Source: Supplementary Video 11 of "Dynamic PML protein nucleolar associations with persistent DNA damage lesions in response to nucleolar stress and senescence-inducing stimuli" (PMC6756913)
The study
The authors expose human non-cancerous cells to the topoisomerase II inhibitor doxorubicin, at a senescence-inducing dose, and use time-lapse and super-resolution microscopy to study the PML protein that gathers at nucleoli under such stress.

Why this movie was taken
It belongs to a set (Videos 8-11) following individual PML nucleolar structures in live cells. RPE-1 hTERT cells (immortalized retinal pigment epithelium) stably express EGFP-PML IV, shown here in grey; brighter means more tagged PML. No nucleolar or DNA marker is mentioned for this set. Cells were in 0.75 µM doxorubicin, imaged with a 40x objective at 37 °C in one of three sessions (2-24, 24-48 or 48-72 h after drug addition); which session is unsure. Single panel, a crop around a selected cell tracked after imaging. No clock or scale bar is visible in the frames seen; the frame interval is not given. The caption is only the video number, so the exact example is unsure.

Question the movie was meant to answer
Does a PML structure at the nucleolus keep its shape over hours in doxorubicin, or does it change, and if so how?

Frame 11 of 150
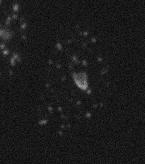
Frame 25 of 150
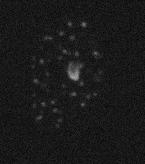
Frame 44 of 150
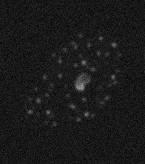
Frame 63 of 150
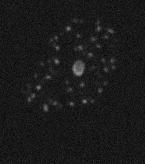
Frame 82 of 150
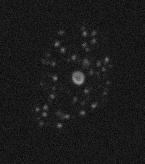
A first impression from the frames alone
Closure passes through a two-density intermediate: a dense old cup joined to a thin, domed PML lobe, with density evening out afterward. Seen: from about frame 39 to 52 a faint rounded lobe with a notch sits on the dense cup. In frames 44-52 the lobe has a visible edge and a dimmer interior, like a thin layer around a round object. The notch fills and brightness evens out by about 57-69. Inference: a thin PML layer may first spread over an exposed round surface, with PML redistributing or being recruited more slowly. An alternative is that round nucleolar material pushed out of the mouth and carried the rim with it. A cup simply drawing its rim together would not obviously give this dense-plus-thin form.

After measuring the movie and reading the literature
Closing PML shell stays dimmer at its mouth
In one cell, an open PML cup at a drug-stressed nucleolus became a closed shell whose mouth side was at first about half as bright as its base, but the difference was already there in the open cup and mostly faded as the shell shortened, with no sign of PML leaving the base.

First, the limits. This is one closing PML coat in one movie. No other closing fork was found in five further movies. Without z-stacks, a nucleolar marker or bleaching, I cannot tell a truly thinner PML layer from a single wall seen where the base shows two.

The shape itself is real. In all 22 frames from 39 to 60 the base is more than 1.5 times as bright as the former mouth. The lobe is rounded, with a slightly brighter rim, and there is a notch on one side until about frame 48.

It is not a stage created by closure. The contrast exceeds 1.5 in 25 of 34 frames before frame 35 and is strongest, near 1.9, at frames 25-34, when the cup is still open. What closure adds is a filled mouth and a curved far edge. Evening comes mainly over frames 60-72, with shortening from 18.4 to 15.1 pixels.

How does it even out? Measured at a fixed distance from the bright pole, the mouth side keeps the same total signal between frames 53-60 and 63-65 (+1.5%) while its area shrinks 12%; the pole loses nothing. Afterwards both rise by about 10%, which may be recruitment or focus. This favours compaction and speaks against PML moving from base to lobe. It also speaks against recruitment during the bean stage, since the mouth side loses about 22% of its signal between frames 25-34 and 53-60.

Could it be optical? Uniform closed shells in simulation do not give the dim far edge, but a uniform, obliquely cut cup does. My model matches the real closed circle only roughly, so this does not settle the matter. The far edge is as sharp as the pole's, arguing against simple defocus. The nuclear spots register well, with axis scaling of 0.99 and 0.96, so the nucleus hardly tilts; the coat alone might.

The reverse movie goes against a general rule: its fork reaches a median of only about 1.3, against 1.15 for the closed circle, and 1 of 38 frames exceeds 1.5. I claim the strong form for this coat only.

The source paper already pictures what appears to be this sequence, bean included, in Figure 4C, counts fork-to-circle events in Figure 4E and says the forces are unknown. The group's later paper speaks of balloons wrapping the nucleolus. What remains new is a small measurement: in one event, early evening accompanied compaction with no loss from the base.

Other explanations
1. Obliquely cut cup of uniform density, one wall in the lobe and two in the base: about 45% as cause of the step (can hold together with the best explanation). Simulation gives lobe 0.46 and far edge 0.54 of the pole against measured about 0.40-0.45 and 0.45-0.5. Against: by 49-59 side and far rims look complete. Not decided.
2. Truly thinner PML layer on the lobe: about 30%. For: simulated uniform closed shells always give a far edge about as bright as the pole, unlike the data, so if the shell is closed by 49-59 it is uneven. Against: dim arms were there before.
3. New thin sheet spreading over a bare surface, thickened later by recruitment: about 10%. For: the mouth interior fills (about 30 to 50, read from a plot). Against: signal on that side falls by about 22% between 25-34 and 53-60 and is flat when the lobe first brightens.
4. PML moving from pole to lobe: about 5%. Pole signal is constant while the lobe brightens. An earlier pole fall (6,390 to 5,105) accompanies a fall in the lobe, so it is not transfer.
5. Lobe only out of focus: about 10%. Its far edge falls off like the pole's (1, .79, .46, .21 against 1, .79, .48, .21).
6. Rotation toward end-on: about 10%. Registered spots match 34-42 per step against 11-16 for mirrored controls; cumulative axis scaling 0.99 and 0.96 over frames 51-80, so nuclear tilt is small, though the nucleus turns about 29 degrees in plane. The coat alone could still turn.
7. Nucleolar material pushed out, carrying the rim: untestable without a marker.

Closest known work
PMC6756913 (opened): same movie set; names, counts and pictures fork-to-circle. Left as new: only the brightness measurements along the coat for one event. PMC11466457 (eLife 2024, same group; passages opened): bowls protrude into funnels or become balloons wrapping the whole nucleolus; no uneven closing stage in those passages. PMC2854101 (not opened, seen in search): assembly of PML bodies, not nucleolar shells.

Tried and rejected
Half-sums about a moving midpoint suggested a 35% gain in the lobe; fixed-distance sums show this was mostly the midpoint moving, so that number is withdrawn. Moment-axis ratios gave low values at frames 9 and 17 (1.0, 1.3); the dipole axis still gives only 7 of 14 above 1.5 in frames 11-24, so the fork's asymmetry is variable. My earlier 'fork feature in 2 of 2 movies' is narrowed. Simulated sphere control gave rim-to-centre 0.61 (summed) or 0.19-0.42 (focal), against about 0.72-0.8 in the real closed circle: the optics are only roughly modelled, which weakens every simulation argument. Signal sums are not focus-corrected, and spot contrast rises over the window. Movies s010, s012 and s014 hold no closing fork; s005 was judged by eye only. Jumps after frame 138 probably come from a neighbouring spot joining the mask.

